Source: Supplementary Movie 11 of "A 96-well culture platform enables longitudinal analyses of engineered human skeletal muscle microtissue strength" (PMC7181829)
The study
The authors grow 3D microtissues from primary human muscle progenitor cells (patient back-muscle biopsies) in a silicone (PDMS) 96-well plate. Each tissue is anchored around two flexible vertical micro-posts, and movement of a post is used to calculate contractile force without removing the tissue.

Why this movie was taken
It is part of the drug tests. Two clips, one vehicle control and one cerivastatin (10 nM), are shown in series; drug or vehicle was given from Day 7 to Day 14 of differentiation and filming was on Day 14. Tissues are stimulated electrically at 20 Hz. Bright-field, 10X objective, iPhone held on the microscope eyepiece; no fluorescent marker, so the colour reports nothing. The view is of a micro-post. Control first is likely, but the two frames checked carry no label. The vehicle is given as DMSO in the movie legend but water in the paper. Playback speed, real time and scale are not known.

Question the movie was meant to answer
How does the micro-post move during electrical stimulation in each clip, and does the movement differ between the two conditions?

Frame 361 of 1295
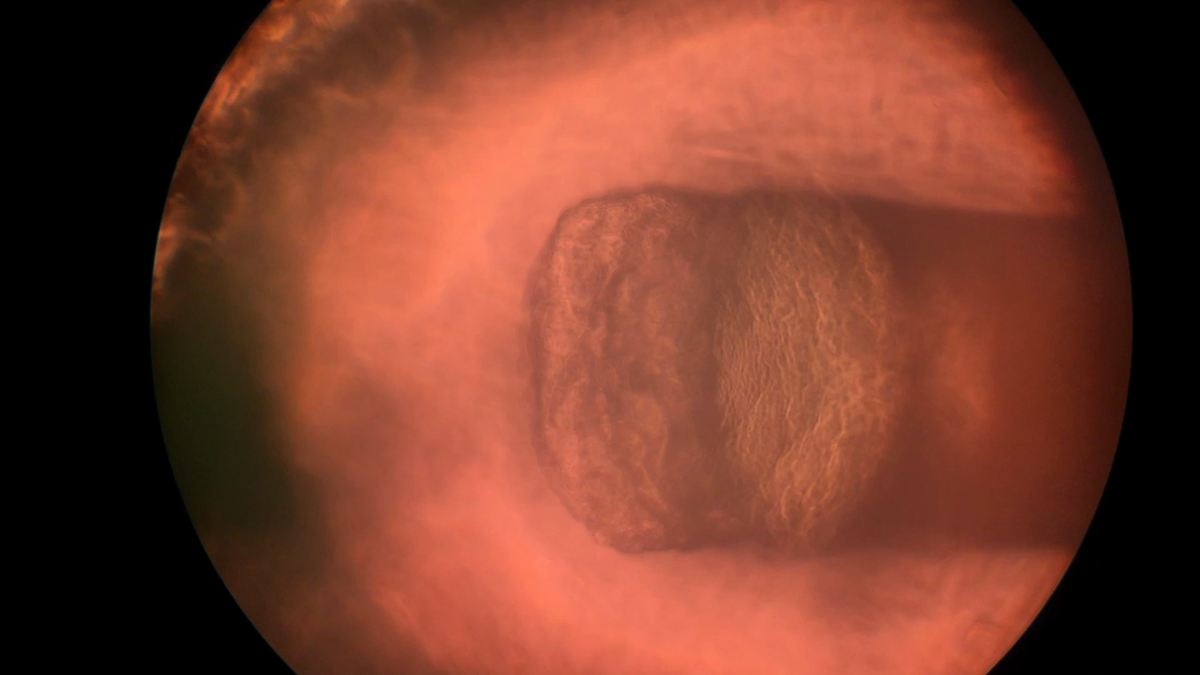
This is an engineered human skeletal muscle: patient-derived progenitors have been cultured in 3D to fuse into multinucleated myotubes, anchored between two flexible silicone posts, one of which is in view. Normally a field pulse depolarises the myotube membranes, the sarcoplasmic reticulum releases calcium, and myosin pulls on actin. At 20 Hz, calcium transients and twitches typically overlap into a sustained, tetanus-like pull that bends each post toward its partner; when pacing stops, calcium is pumped back and the post's elasticity returns it.

The experiment asks whether a week of cerivastatin weakens that pull. Statins block HMG-CoA reductase and so the mevalonate pathway; in other muscle studies, loss of prenylated proteins is linked to atrophy and myofibre damage. Human muscle bundles grown from biopsies lose tetanic force after two weeks of cerivastatin, increasingly with dose (PMC4337710).

The movie's opening titles announce a 20 Hz tetanus and name this clip the control tissue. The post's rough-textured end sits near the well's dark edge, and a darker, straight-sided band runs from it away from that edge. The band is probably the muscle itself, whose arms grip the sides of the post on their way to the partner; I cannot resolve individual myotubes or striations. One frame cannot distinguish rest from contraction, or passive tension from active force. This post position serves as the reference for later movement.

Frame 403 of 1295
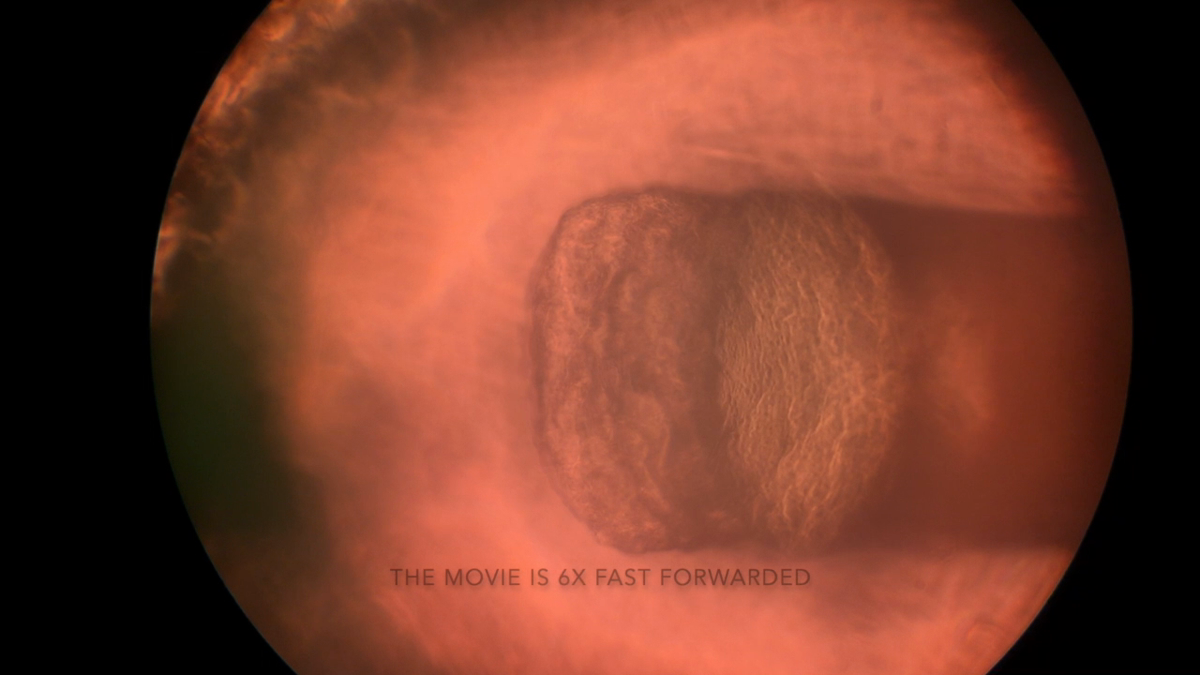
The muscle and post stay in mechanical balance through nearly all of this interval. The post's outline and surface texture hold their place against the well edge to within a tenth of a percent of the post's width. Only in the last frame does the post edge toward the partner side, by about half a percent of its width. That is several times the jitter, so a pull may just be starting.

A still post means that tissue tension and the post's elastic recoil are equal, not that tension is absent. The likeliest reading is a tissue resting on its passive tension before stimulation. A steady fused contraction already under way would look equally still, and no stimulus marker separates the two.

A caption now gives the playback as 6× real time, which settles the speed I lacked, though the frame rate is still unknown. Any pull shown at this speed really takes six times longer. Individual 20 Hz twitches would probably be too brief to resolve, leaving mainly the summed force. This stretch says nothing yet about cerivastatin.

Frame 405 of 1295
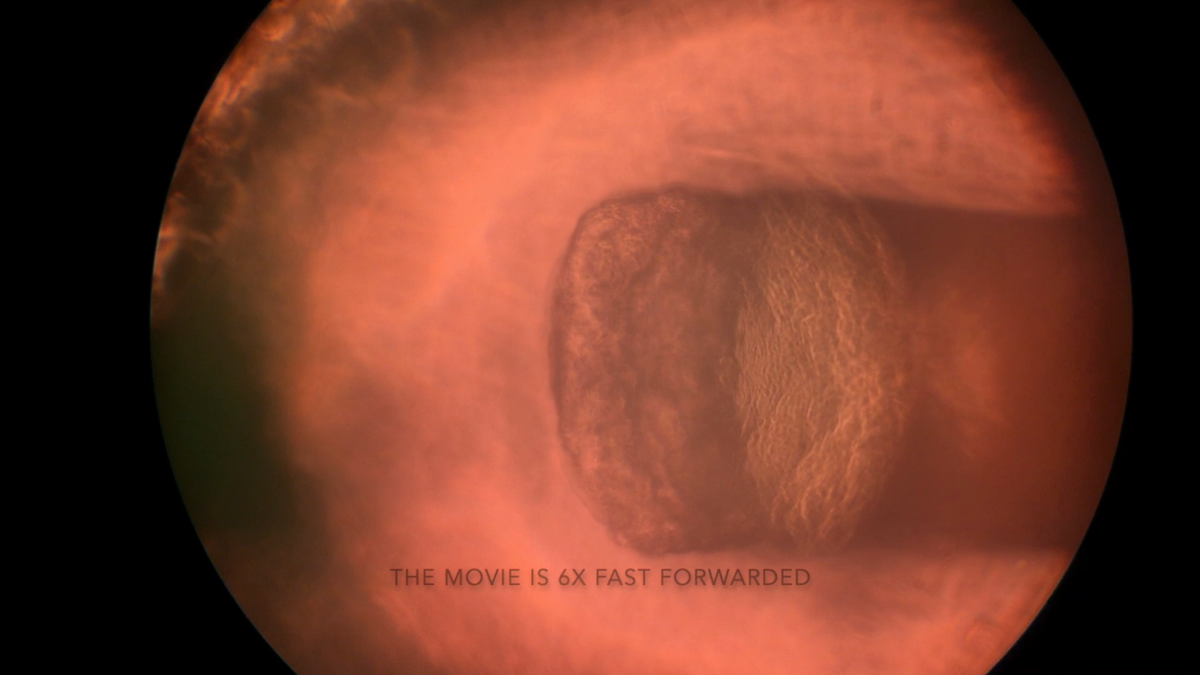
The muscle has begun to contract, its myotubes shortening together and bending the post toward the partner. Almost at once the whole rough-textured post end moves several percent of its width away from the well edge, while that edge and the streaks beside the post stay put, which argues against a shift of the stage or phone. The post's surface texture also changes focus, probably because it tilts as it bends.

The abrupt start fits electrical pacing: calcium release recruits cross-bridges across many myotubes faster than slow remodelling of passive tension could act. The movie's title says the stimulus is a 20 Hz tetanus, but no marker shows when it is on, and I cannot tell yet whether the pull will hold as a fused contraction.

This supports the earlier reading of a resting tissue and makes an already established contraction less likely. The muscle pulls along the line of the dark, straight-sided band, which fits that band being the tissue body. Any cerivastatin effect awaits the second clip.

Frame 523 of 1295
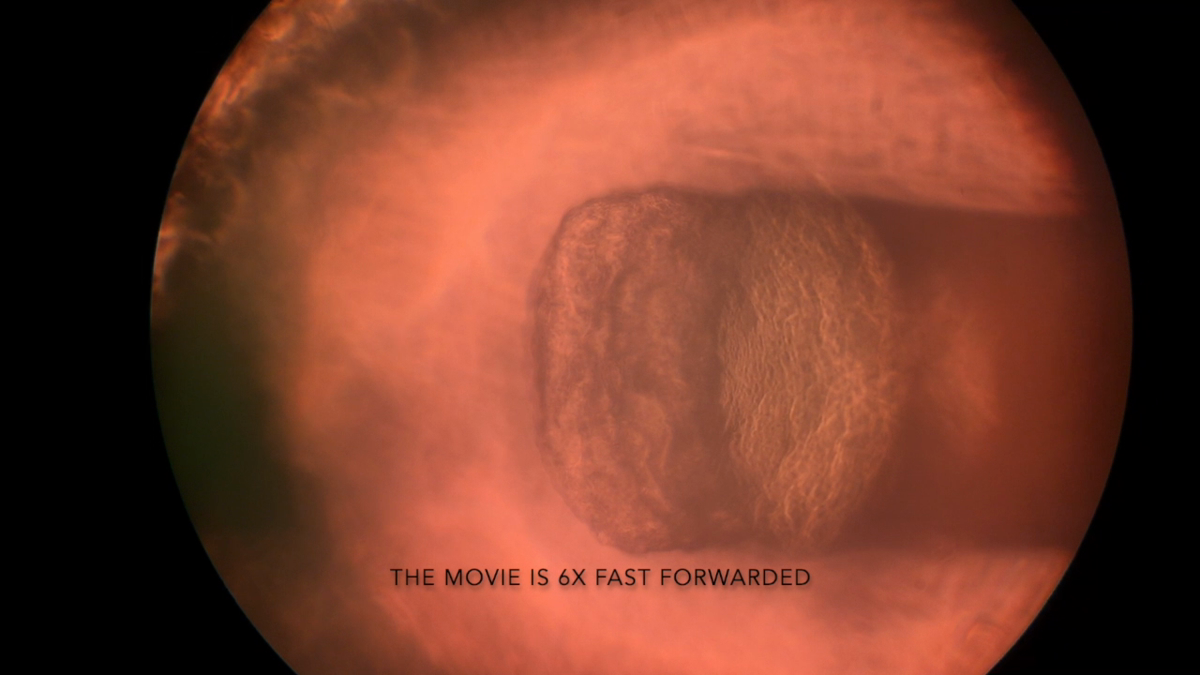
The muscle contracts and relaxes twice. Starting from the force already building, the post end rises quickly, then creeps to a peak about 10% of its width from rest, springs back almost to its outer position, is drawn in again to the same extent, and has nearly returned by the current frame. The well edge and nearby streaks stay put throughout, so the tissue is doing the moving.

Probably each pull is one 20 Hz train whose twitches sum into a fused contraction, since each climbs smoothly without visible ripple. In the pauses the sarcoplasmic reticulum takes calcium back up, cross-bridges detach, and the bent post's elasticity restores its position. The recoil starts fast and slows into a tail that has not quite finished when the second pull begins. Two equal peaks suggest little fatigue so far. Focus shifts back and forth with position, supporting reversible tilting.

The bumpy-edged layer on the side away from the partner moves with the post and is probably muscle looped around it, although it could include the post's own side wall; the wrinkled face is probably the post tip. Nothing here tests cerivastatin yet.

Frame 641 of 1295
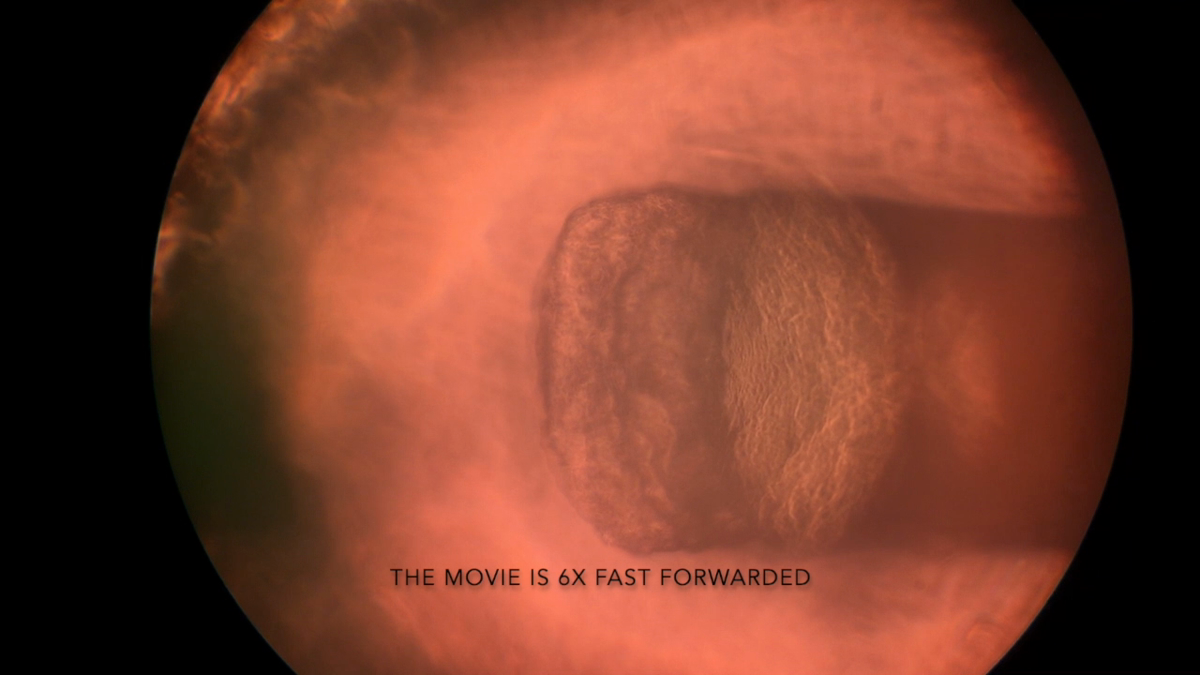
The muscle goes on contracting and relaxing, now with slightly smaller peaks. It draws the post end toward the partner twice more, to about 10% and then 9.6% of the post's width from the original rest. The post also recoils a little less fully each time, so the excursion from its own starting place has dropped by roughly a seventh since the first pull.

That small decline could be early fatigue, with less calcium released or fewer cross-bridges formed per train, or slow creep in the muscle and matrix. Recoil is not slower than before, so failing calcium reuptake or ATP supply is unlikely.

Just before each of these pulls, the post makes an additional brief shift of under 1% of its width and starts to settle back. The wrinkled face and bumpy layer move together while the surrounding well does not, so these are probably small twitches of the muscle. They could be spontaneous, as seen in other tissues of this kind, or answers to stray single pulses; no stimulus marker decides.

By the current frame the fourth pull is mostly over, and the remaining inward offset is unfinished relaxation. The bumpy outer layer and wrinkled face travel nearly together, so force passes to the post with little slip.

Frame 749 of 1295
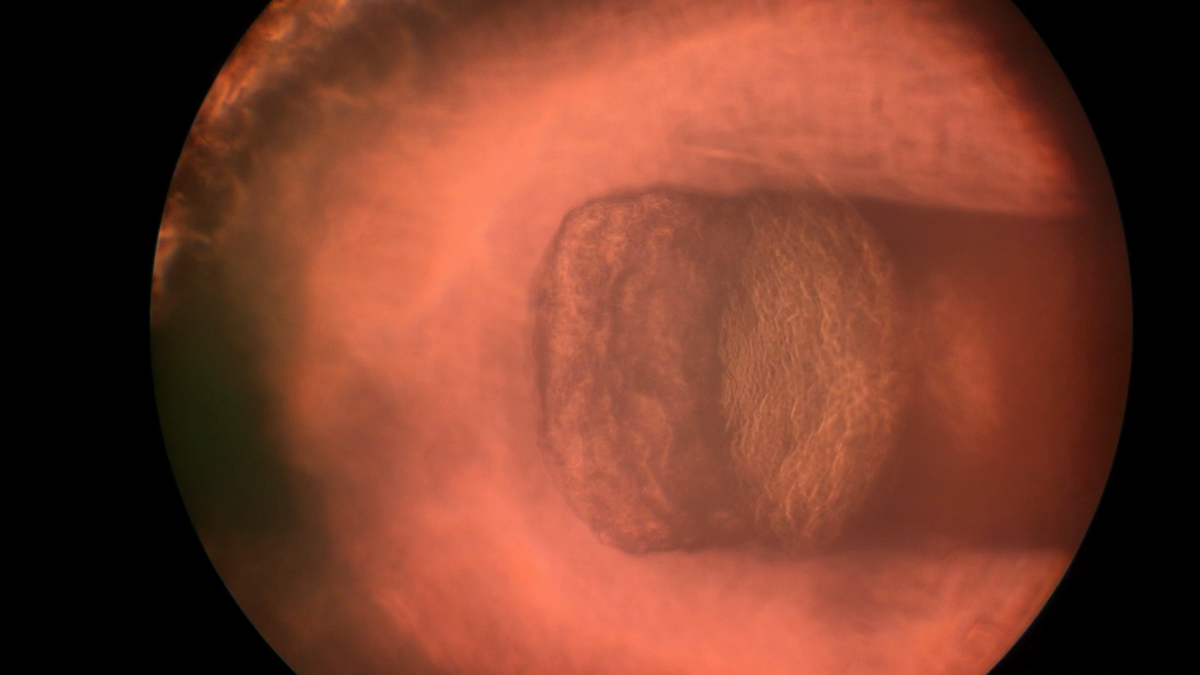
The muscle contracts once more, its fifth and smallest full pull, and then relaxes. After the previous recoil ends, two small twitches of under 1% of the post's width interrupt the rest; the post is then drawn in to about 9% of its width from the original rest and springs back.

Measured from its own starting place, this pull is about a fifth smaller than the first. That suggests mild fatigue, or creep of the tissue, over five contractions. The fast recoil still fits prompt calcium reuptake and cross-bridge detachment.

The tail is not a simple creep outward. Two more small twitches interrupt it, each rising abruptly and fading, while the well edge and nearby streaks stay put. They are probably spontaneous contractions or answers to isolated pulses. The post ends about 1% of its width short of its original position, partly because the last twitch has not faded. Its troughs have also moved inward over the clip, which may be viscoelastic lag in matrix and myotubes or a little residual cross-bridge tension. No second clip has appeared yet.

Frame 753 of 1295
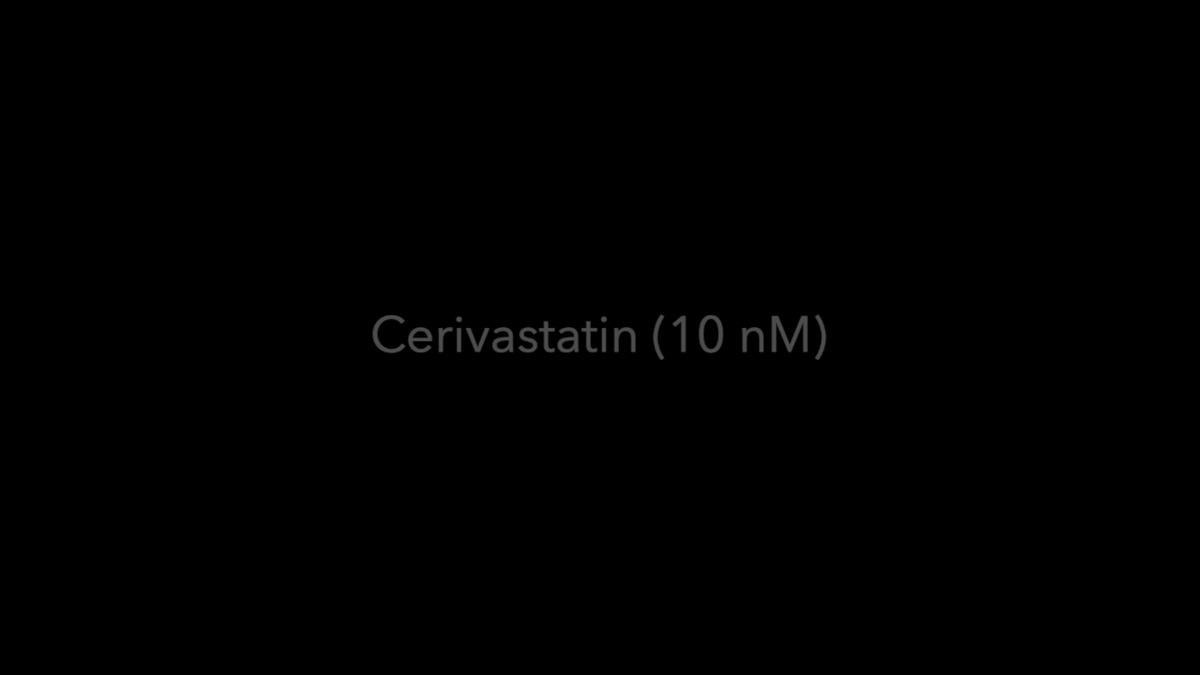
No muscle is in view now: a title card announces cerivastatin (10 nM), so the control clip is over. Its five pulls, each about 9–10% of the post's width and declining slightly, with fast recoil, are the baseline for untreated tissue.

The next tissue should be a different one, exposed to the drug during the second week of differentiation. In other muscle studies, statins reduce the prenylation of small GTPases such as Rho and Rac, disturb mitochondria and switch on atrophy genes such as atrogin-1. Thinner or fewer myotubes, with less contractile protein, would pull the post less far; impaired calcium reuptake or ATP supply would instead slow its recoil or make successive pulls shrink faster than the control's. Those are predictions. Tissue height on the post and playback speed must also match before smaller movement can be read as weaker muscle.

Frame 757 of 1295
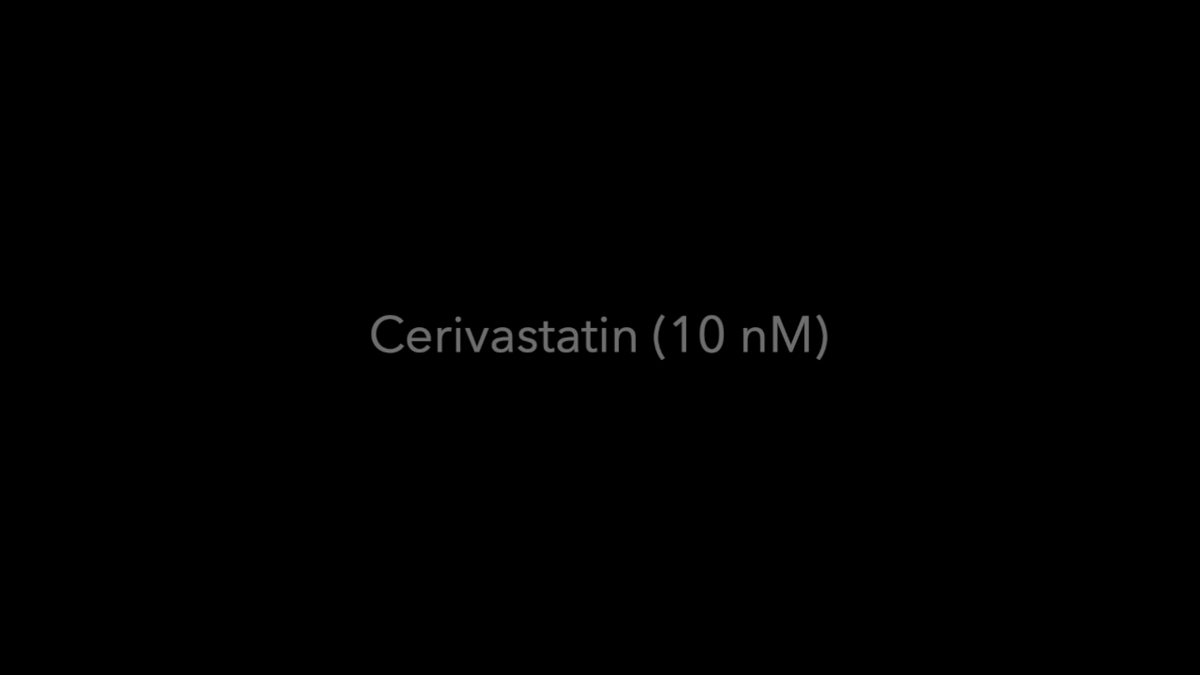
The cerivastatin-treated muscle is still out of view; the title card is only fading in, so this interval adds nothing about contraction or drug effect.

The first view of this tissue will be useful before any pull occurs. A post's starting position reflects passive tension from matrix and myotubes together, whereas its movement during stimulation reports active cross-bridge force, and a statin could change either one. If cerivastatin has mainly cost the tissue contractile protein, the post should still move with each stimulus but less far. If the myotubes have been lost or can no longer be excited, it might hardly move at all. These remain predictions, and because each condition is represented by a single tissue, even a clear difference would illustrate a drug effect without establishing its size.

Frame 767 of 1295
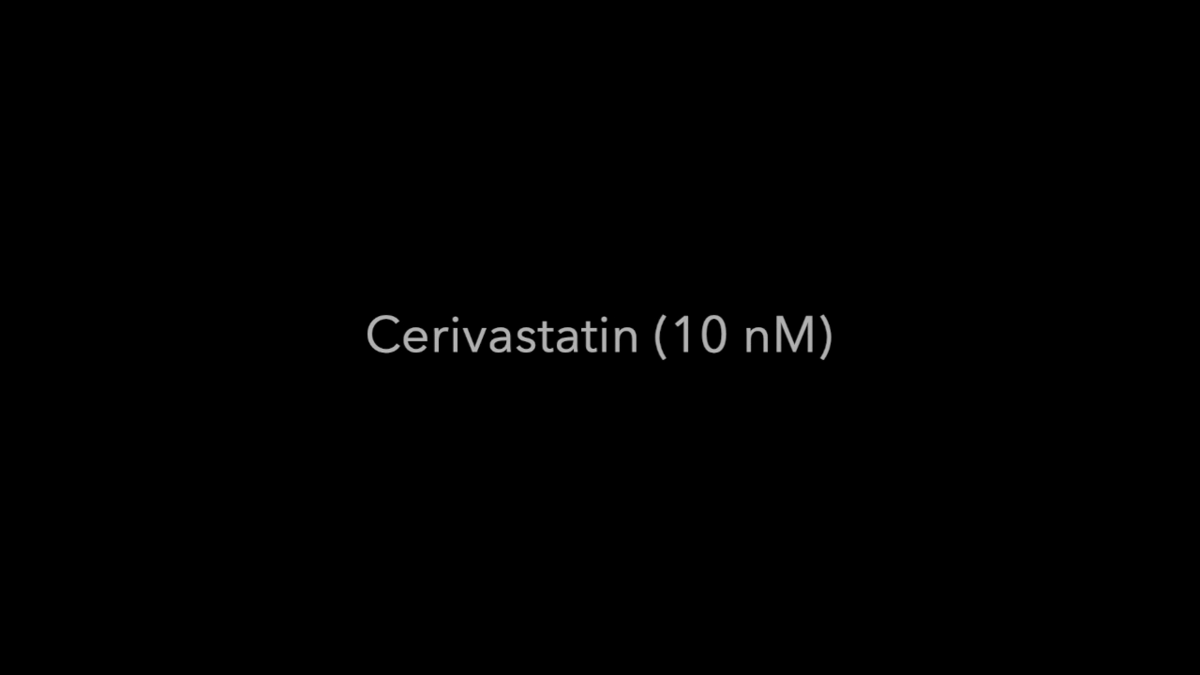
The cerivastatin-treated muscle is still hidden behind its title card, so this interval shows no contraction, no recoil and no resting post position. The comparison with the control has not begun, and the predictions made earlier stand untested.

Timing will matter when the tissue appears. The drug was given from Day 7 to Day 14, when myotubes would normally already have fused and be enlarging and assembling sarcomeres. In the same type of plate, nuclear accretion has levelled off and tissues already contract by Day 8 (PMC12882220). A weaker pull would therefore more probably reflect impaired growth or upkeep of existing myotubes than a failure to form them, although post movement alone cannot separate these.

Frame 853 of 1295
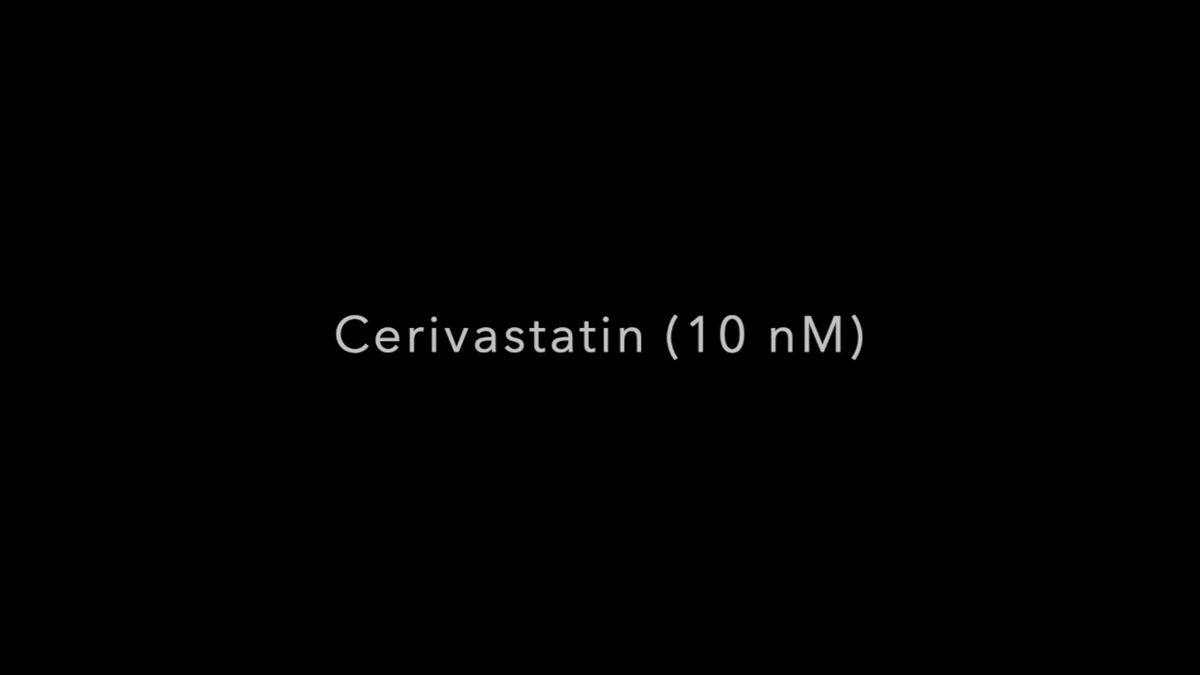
The cerivastatin-treated muscle stays out of view behind its title card, which is now fading, so this interval shows no contraction, recoil or resting post position. The comparison with the control has still not begun, and nothing here supports or weakens the earlier predictions.

When the tissue appears, the most informative measure will be how far each pull moves the post from that post's own resting place, since passive tension and post placement can differ between tissues. Even a clearly smaller excursion would show only that less active force reaches the post. It could come from less contractile protein, weaker calcium release, or fewer myotubes responding to the field, and the bright-field view cannot separate these.

